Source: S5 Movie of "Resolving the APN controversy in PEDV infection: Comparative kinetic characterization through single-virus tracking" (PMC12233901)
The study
The authors follow individual fluorescent virus particles in living pig intestinal epithelial cells (IPECs) and compare how four pig coronaviruses, which differ in their reported use of porcine aminopeptidase N (pAPN), enter cells.

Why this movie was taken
It gives additional single-particle examples, one per virus. Red is virus whose lipid envelope was labelled with the dye DiD; green is pAPN, overexpressed from a plasmid as a fluorescent fusion protein. Four panels: A, PEDV; B, TGEV; C, PDCoV; D, SADS-CoV. A white arrow in the first frame of each panel points to a red particle. Virus was bound at 4 °C for 30 min, unbound virus was washed off, and cells were filmed by confocal microscopy at 37 °C. Each panel has its own clock in seconds, starting at 0; in the last frame they read 164 (A), 123 (B), 144 (C) and 201 (D). No scale bar is visible, and the panels may differ in magnification.

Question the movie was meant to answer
How does each marked virus particle move over time, and what is its relation to the pAPN signal?

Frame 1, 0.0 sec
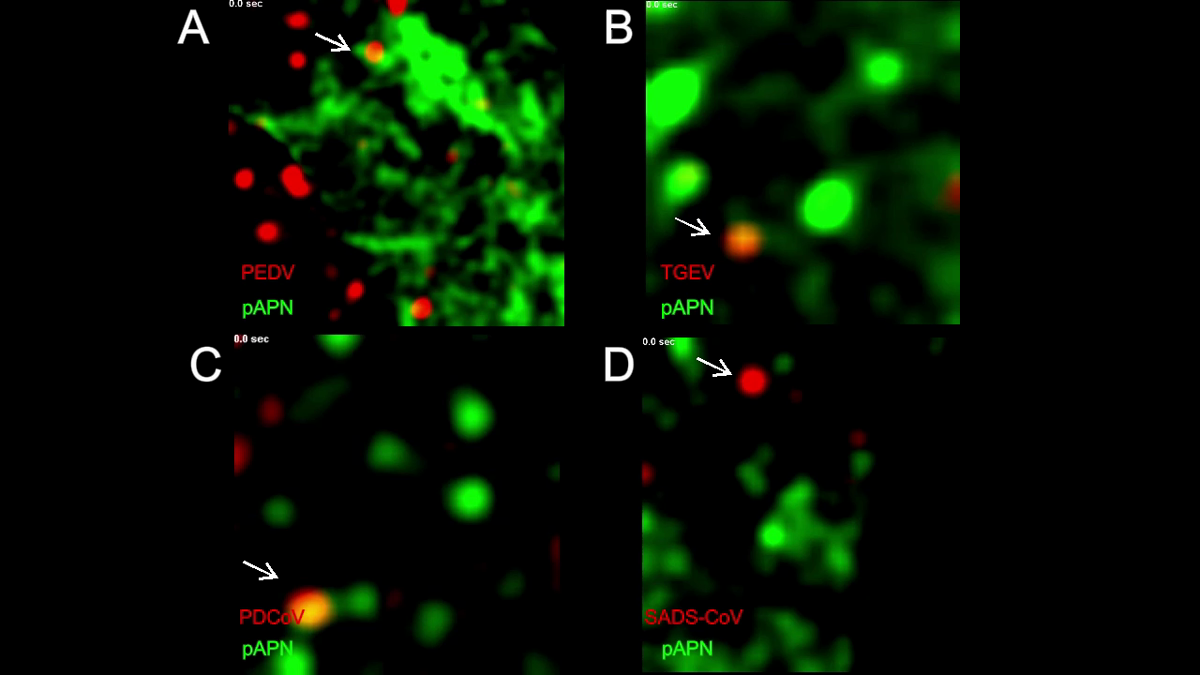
Porcine aminopeptidase N is a membrane-anchored peptidase that normally trims peptides at the intestinal cell surface. Coronavirus spikes can exploit such proteins: the virion attaches, is often taken up by endocytosis, and then fuses its envelope with a host membrane. In other work, pAPN is an established receptor for TGEV and supports PDCoV entry, SADS-CoV enters without it, and its role for PEDV is disputed. Binding in the cold lets virions attach while holding back endocytosis, so warming starts uptake roughly together. The experiment asks whether each virion, followed by its DiD-labelled envelope, travels with pAPN.

At the start, three of the four marked virions already coincide with pAPN. The PEDV particle sits beside a dense pAPN-rich region, although several neighbouring PEDV particles lie where little pAPN is detectable. The TGEV particle overlaps weaker pAPN signal, and the PDCoV particle overlaps pAPN strongly, next to further pAPN spots. The SADS-CoV particle shows no detectable pAPN, only a separate spot nearby. The compact pAPN spots are probably vesicles or membrane clusters. Overlap at this resolution shows proximity, not binding, and overexpression raises chance encounters; sustained joint movement would be stronger evidence. One frame cannot show whether any virion is already internalised.

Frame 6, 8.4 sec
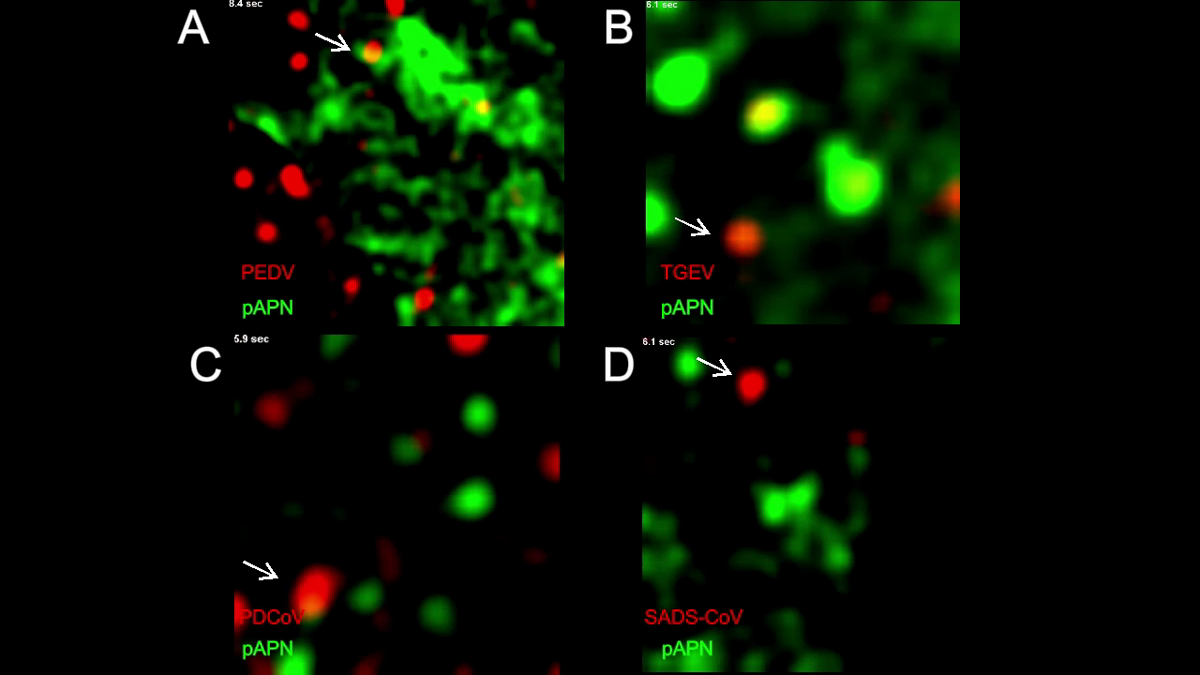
The marked virions barely travel during these first seconds, while the pAPN compartments around some of them move and rearrange. The cell's trafficking is therefore active at 37 °C, and the virions are probably still tethered at the membrane or held in confined early compartments.

PEDV keeps its partial overlap with pAPN at the edge of the dense region while the surrounding pAPN network remodels. TGEV stays in place but its pAPN signal weakens. Nearby, a pAPN-rich body carries virus signal at one edge by about 3 s, and by 6 s a strongly double-positive body lies farther away. This is probably the same vesicle carrying an unmarked virion, though sampling every 3 s cannot prove identity. PDCoV shifts slightly and loses most of its overlap, keeping some pAPN at one edge; pAPN may have separated from it or left the focal plane. SADS-CoV remains without detectable pAPN. Initial overlap therefore did not guarantee a lasting association.

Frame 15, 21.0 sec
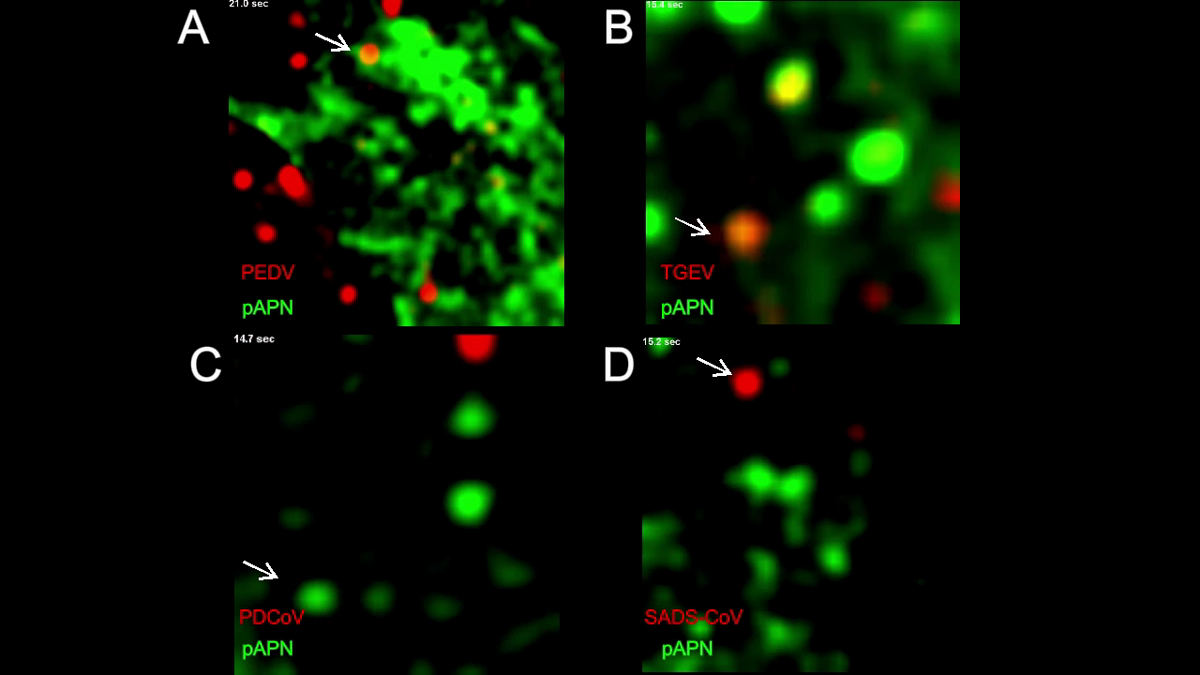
TGEV and PEDV virions remain confined while the pAPN compartments around them keep remodelling, so neither virion shows directed transport yet. PEDV stays at the edge of the dense pAPN region, partly overlapping it. TGEV holds its place and its pAPN signal recovers somewhat, so the earlier weakening was not a lasting separation. Nearby, a two-lobed pAPN body resolves into a large and a small body by about 9 s, either by fission or because two touching vesicles drew apart. The double-positive body shifts modestly with both signals together, as expected if virus and pAPN share a carrier.

PDCoV regains pAPN overlap at about 9 s, so its earlier loss was also transient. Its DiD signal is then undetectable from about 12 s, while pAPN remains at that site. Most other PDCoV signals vanish simultaneously, making a focus or detection change likelier than synchronous fusion. SADS-CoV barely moves and stays separate from nearby, mobile pAPN.

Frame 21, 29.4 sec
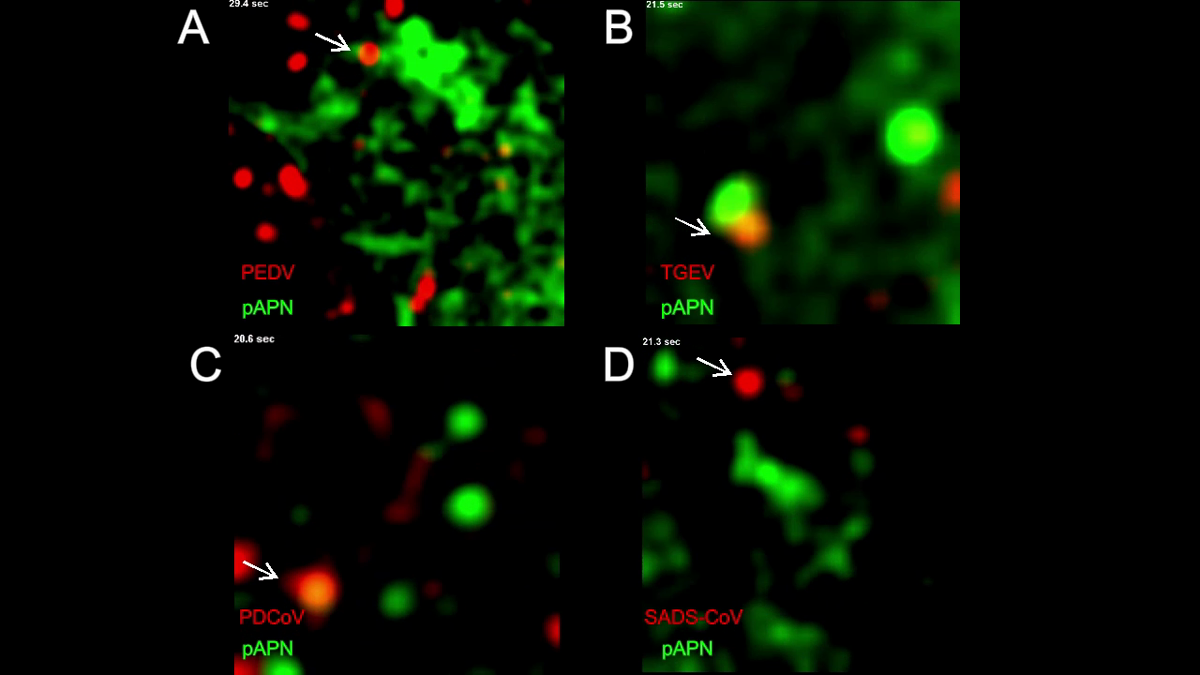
A pAPN-rich vesicle meets the marked TGEV virion, which itself barely moves, so the compartment comes to the virus. By 18 s a pAPN body lies close to TGEV, whose own pAPN signal has dipped again, and by 21.5 s the two touch while TGEV regains pAPN signal. This could be endosome docking or early fusion, but a chance encounter remains possible until they stay or move together. The body may be the earlier double-positive or smaller one; the 3-s sampling leaves its identity open.

PDCoV's DiD signal returns at about 17.6 s on the same pAPN-positive site and persists, and other PDCoV signals reappear too. This argues against the earlier loss being fusion and suggests that virus and pAPN share a confined site. Faint elongated DiD structures nearby may be moving particles or labelled membrane.

PEDV stays put but loses some pAPN overlap as the dense region draws away. SADS-CoV remains stationary and pAPN-negative while the pAPN clusters below reshape.

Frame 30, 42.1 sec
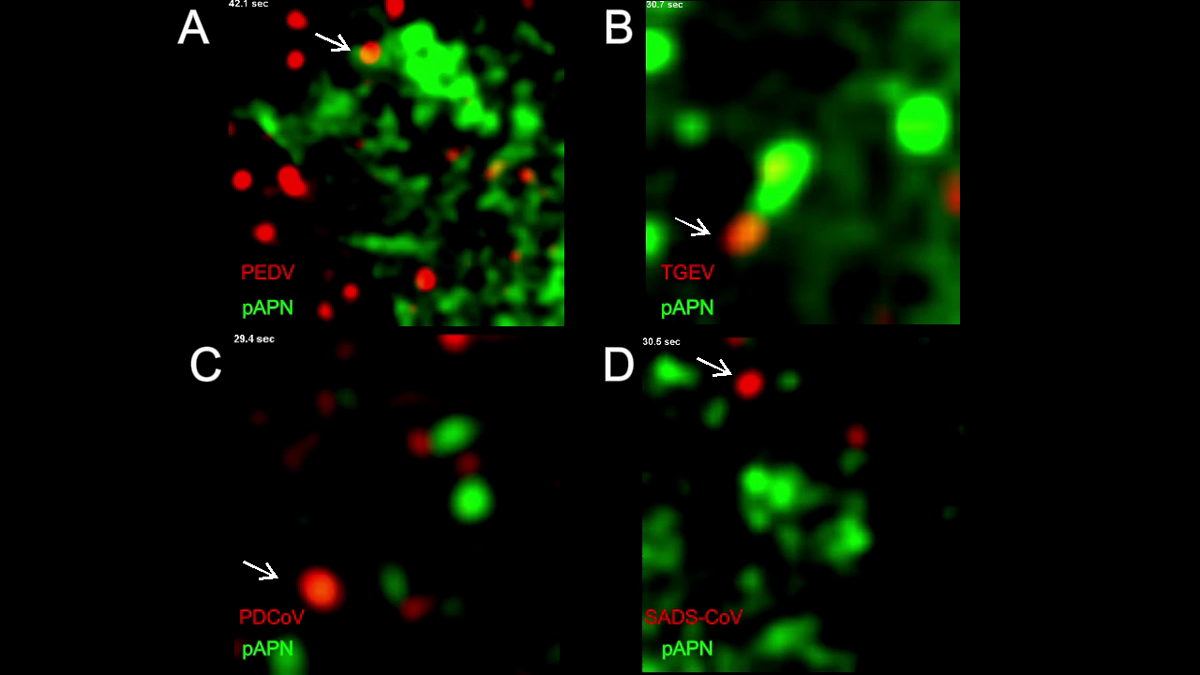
A pAPN carrier appears to pass the TGEV virion without carrying it off. The body touching TGEV stays beside it at 24.6 s and already contains DiD, then draws away by 27.7 s with faint DiD between them. Meanwhile an elongated pAPN structure overlaps TGEV strongly. By 30.7 s that overlap has fallen, and a longer pAPN body lies on the virion's far side, probably because the second carrier slid past and joined the first. TGEV shifts only slightly, which favours brief docking or crowding over stable fusion, although it keeps some pAPN signal.

PDCoV's DiD signal drops out again at 23.5 s and returns by 26.4 s, with a short-lived tail, at the same site but with weaker pAPN overlap. Another DiD particle, undetectable just before, lights up only during the dropout, so a change of focal plane is likelier than a general detection failure, and shared confinement with pAPN is less certain.

PEDV remains confined beside the remodelling pAPN region, with partial overlap. SADS-CoV stays put and pAPN-negative although a pAPN body lies close by.

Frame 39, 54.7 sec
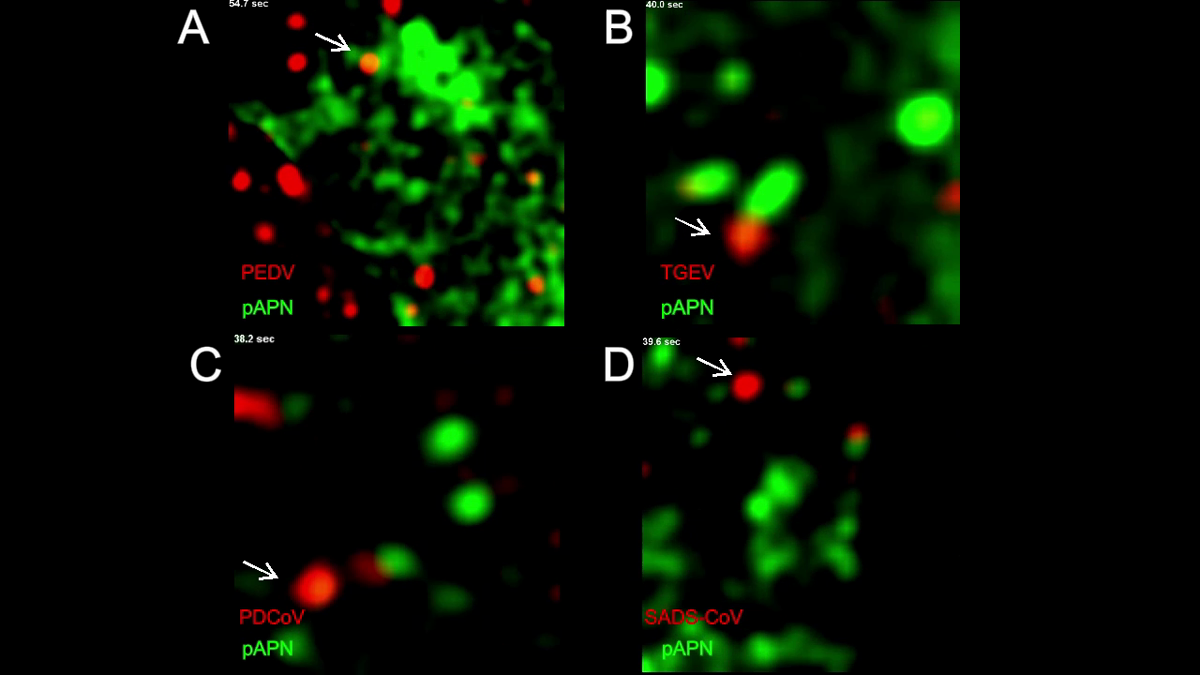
The TGEV virion stays confined while pAPN carriers move against and away from it, so contact recurs without transport. By 33.8 s the joined body has drawn off as two lobes, only one clearly containing DiD, and TGEV's own pAPN signal is low. At 36.9 s the lobes overlap and the DiD-poor one touches the virion. By 40.0 s they are apart: that lobe stays against TGEV while the DiD-containing one moves away. The carriers probably only docked or crowded together, so "joined" in my last note should not be read as fusion.

PDCoV overlaps pAPN strongly at 32.3 s, loses its DiD signal at 35.3 s and is back in place by 38.2 s with less overlap. Dropouts near 12, 23.5 and 35 s are evenly spaced, suggesting a recurring focus or acquisition effect rather than uptake or fusion.

PEDV keeps its partial overlap as the surrounding pAPN network remodels. Marked SADS-CoV stays put without pAPN, but an unmarked SADS-CoV particle partly overlaps a pAPN spot, perhaps by chance, showing that brief overlap alone cannot establish receptor use.

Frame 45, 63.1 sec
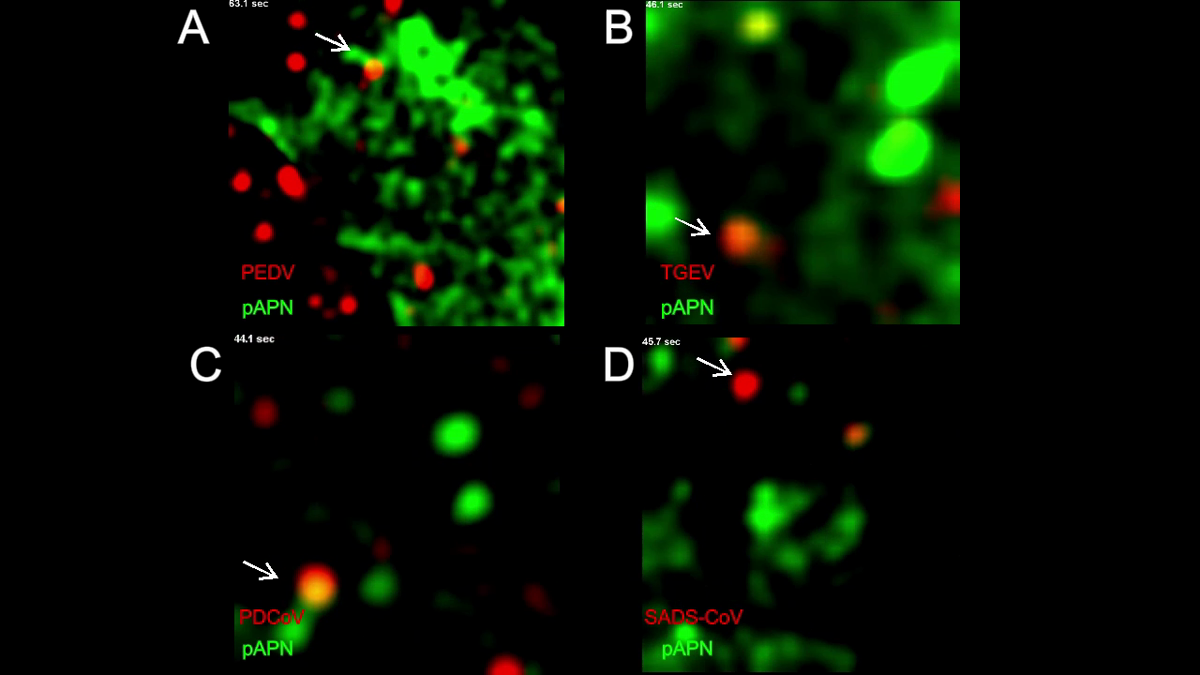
The TGEV virion keeps a weak pAPN signal of its own after the larger pAPN carriers leave, so that signal is not just spill-over from them. By 43.0 s the carrier that touched it is gone, and a second pAPN body has appeared against the large one farther off, probably the same carrier after a fast run, though the 3-s gap leaves this unproven. The body still near the virion at 43.0 s, probably the DiD-containing one, has gone by 46.1 s. TGEV itself barely moves and is probably still tethered or in a confined compartment.

PDCoV regains strong pAPN overlap by 44.1 s as a pAPN extension from the neighbouring body reaches its site, which fits renewed contact or shared membrane. PEDV shifts slightly, still overlapping pAPN at the network's edge.

Marked SADS-CoV stays put without pAPN. The unmarked SADS-CoV particle now overlaps pAPN almost fully, in two successive time points, so my "brief overlap" was too dismissive; a shared endosome would explain it without receptor use.

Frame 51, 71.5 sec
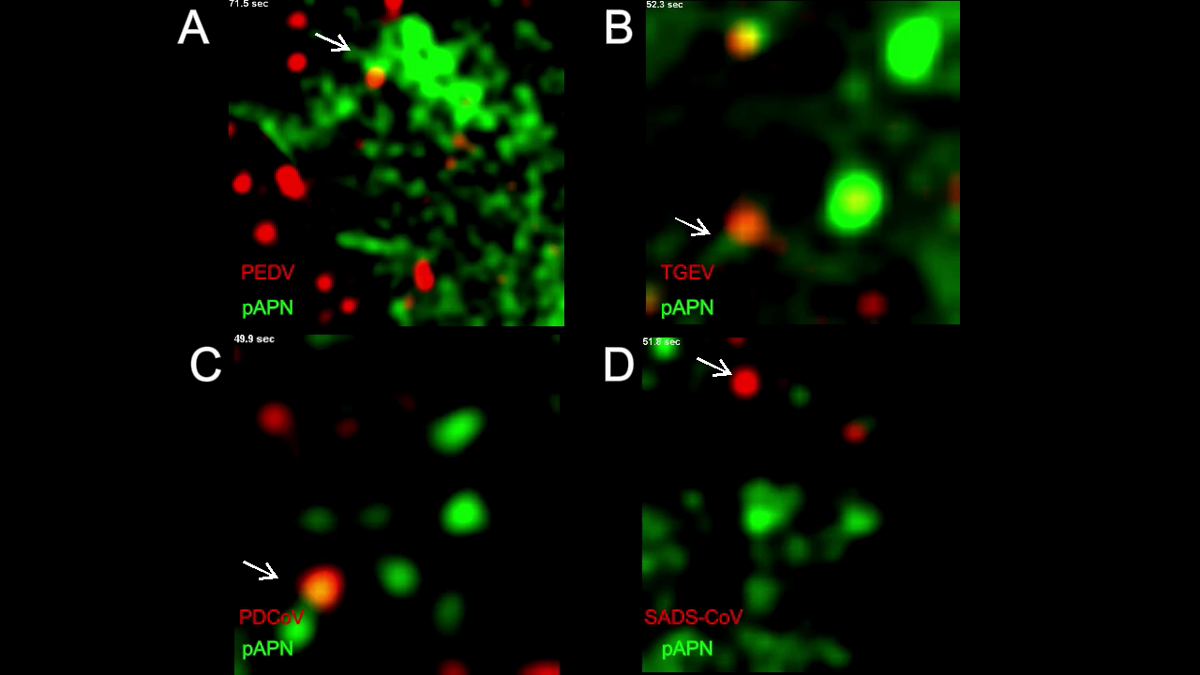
The pAPN carriers near TGEV keep moving while the marked virion stays confined. The two touching pAPN bodies separate by 49.2 s, and the nearer one heads back toward TGEV without reaching it. That body's DiD is clear at its centre by 52.3 s, so it probably carries an unmarked virion with pAPN. My last note therefore placed the DiD-containing carrier too confidently; the two may have been swapped. TGEV keeps its own weak pAPN signal.

The marked PDCoV virion appears almost pAPN-free at 47.0 s, then overlaps pAPN again by 49.9 s. Most other PDCoV signals and several pAPN spots also fade at 47.0 s, on the schedule of the earlier dropouts, which strengthens the focus or acquisition explanation over real separation.

PEDV shifts slightly along the pAPN network's edge with partial overlap. Marked SADS-CoV stays put and pAPN-negative. The unmarked SADS-CoV particle loses most of its overlap, leaving pAPN at one edge, which weakens the shared-endosome idea.

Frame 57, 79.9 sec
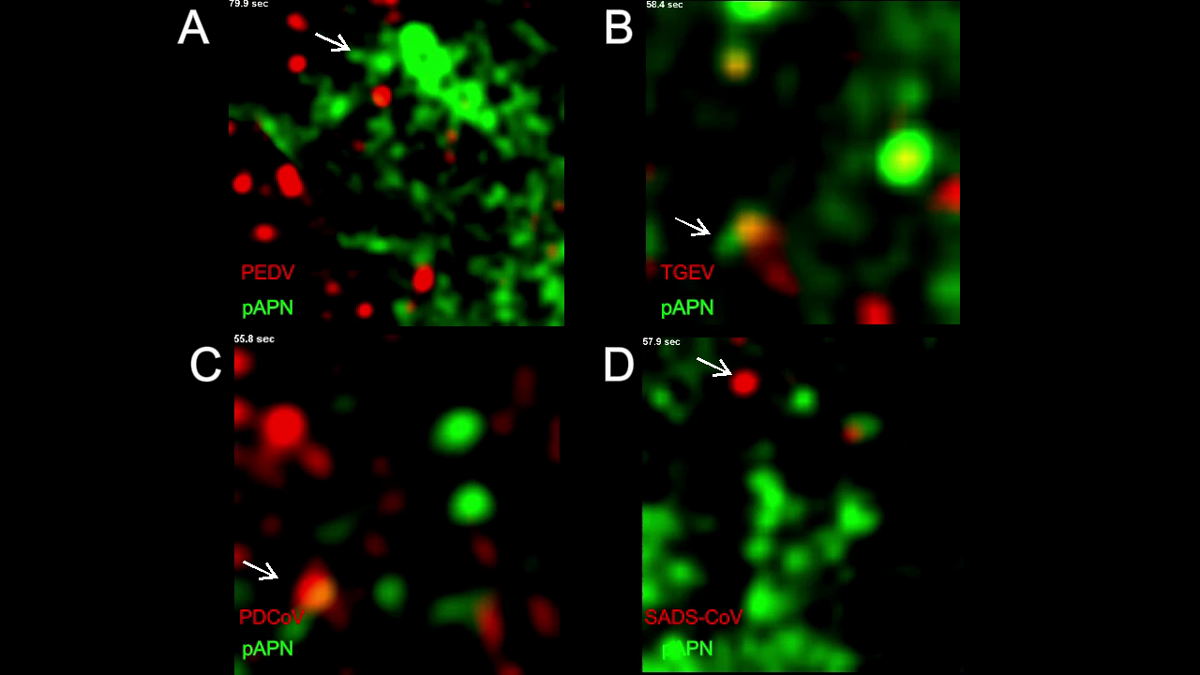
The marked PEDV virion makes its clearest move so far, leaving the edge of the dense pAPN region within about 4 s and then slowing. It loses most of its overlap, with a little pAPN signal left over its centre at 79.9 s. Several neighbouring virions barely move, so whole-cell drift is unlikely; the virion has probably shifted along the membrane or with a small carrier, leaving most nearby pAPN behind.

TGEV stays confined and gains pAPN by 55.3 s, then at 58.4 s shows pAPN on one side and a longer DiD tail on the other. The tail could be a second particle or labelled membrane. The large pAPN carrier moves away; its DiD fades at 55.3 s and returns, as do other TGEV signals, so a focus change is likelier than cargo loss.

PDCoV's overlap dips, then partly recovers as many other DiD signals brighten together, again favouring a focus effect. Marked SADS-CoV stays pAPN-negative. The unmarked particle has a pAPN body beside it again, which keeps a shared or adjoining compartment possible.

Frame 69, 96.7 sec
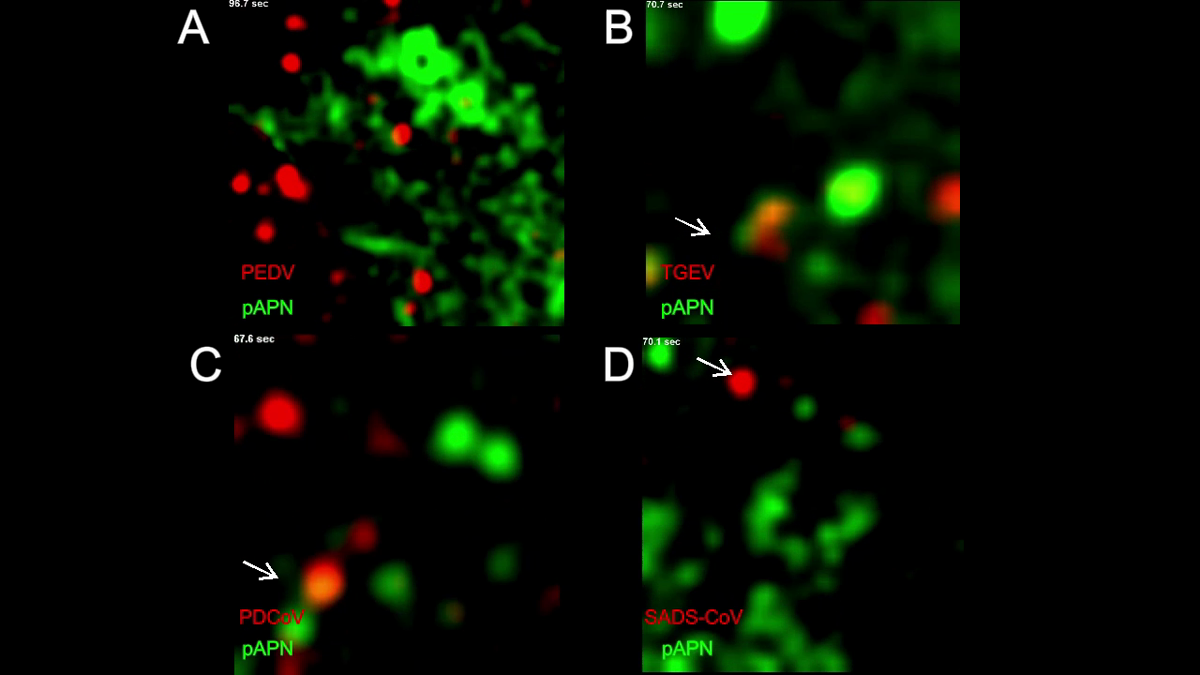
The marked PEDV virion moves in a stop-and-go pattern. It nearly pauses from 79.9 to 92.5 s, then steps again by 96.7 s, farther from the dense pAPN region, while neighbouring virions barely move. A little pAPN overlap remains at its edge, so it may ride a small pAPN-poor carrier or diffuse between membrane traps.

TGEV shows short-range joint movement: the virion and the pAPN against it shift slightly together through 70.7 s while nearby virions stay put. This supports a shared carrier or membrane patch better than repeated chance contact. Its DiD tail vanishes at 61.5 s and a shorter extension appears at 67.6 s, probably from another particle or labelled membrane. The large DiD-containing pAPN carrier backs off, then heads toward TGEV without clear contact.

PDCoV keeps its pAPN overlap throughout, even as other DiD signals dim at 58.8 s, strengthening the case for lasting association. Marked SADS-CoV stays still and pAPN-negative; the unmarked particle briefly overlaps pAPN, then dims and separates, further weakening a shared compartment.

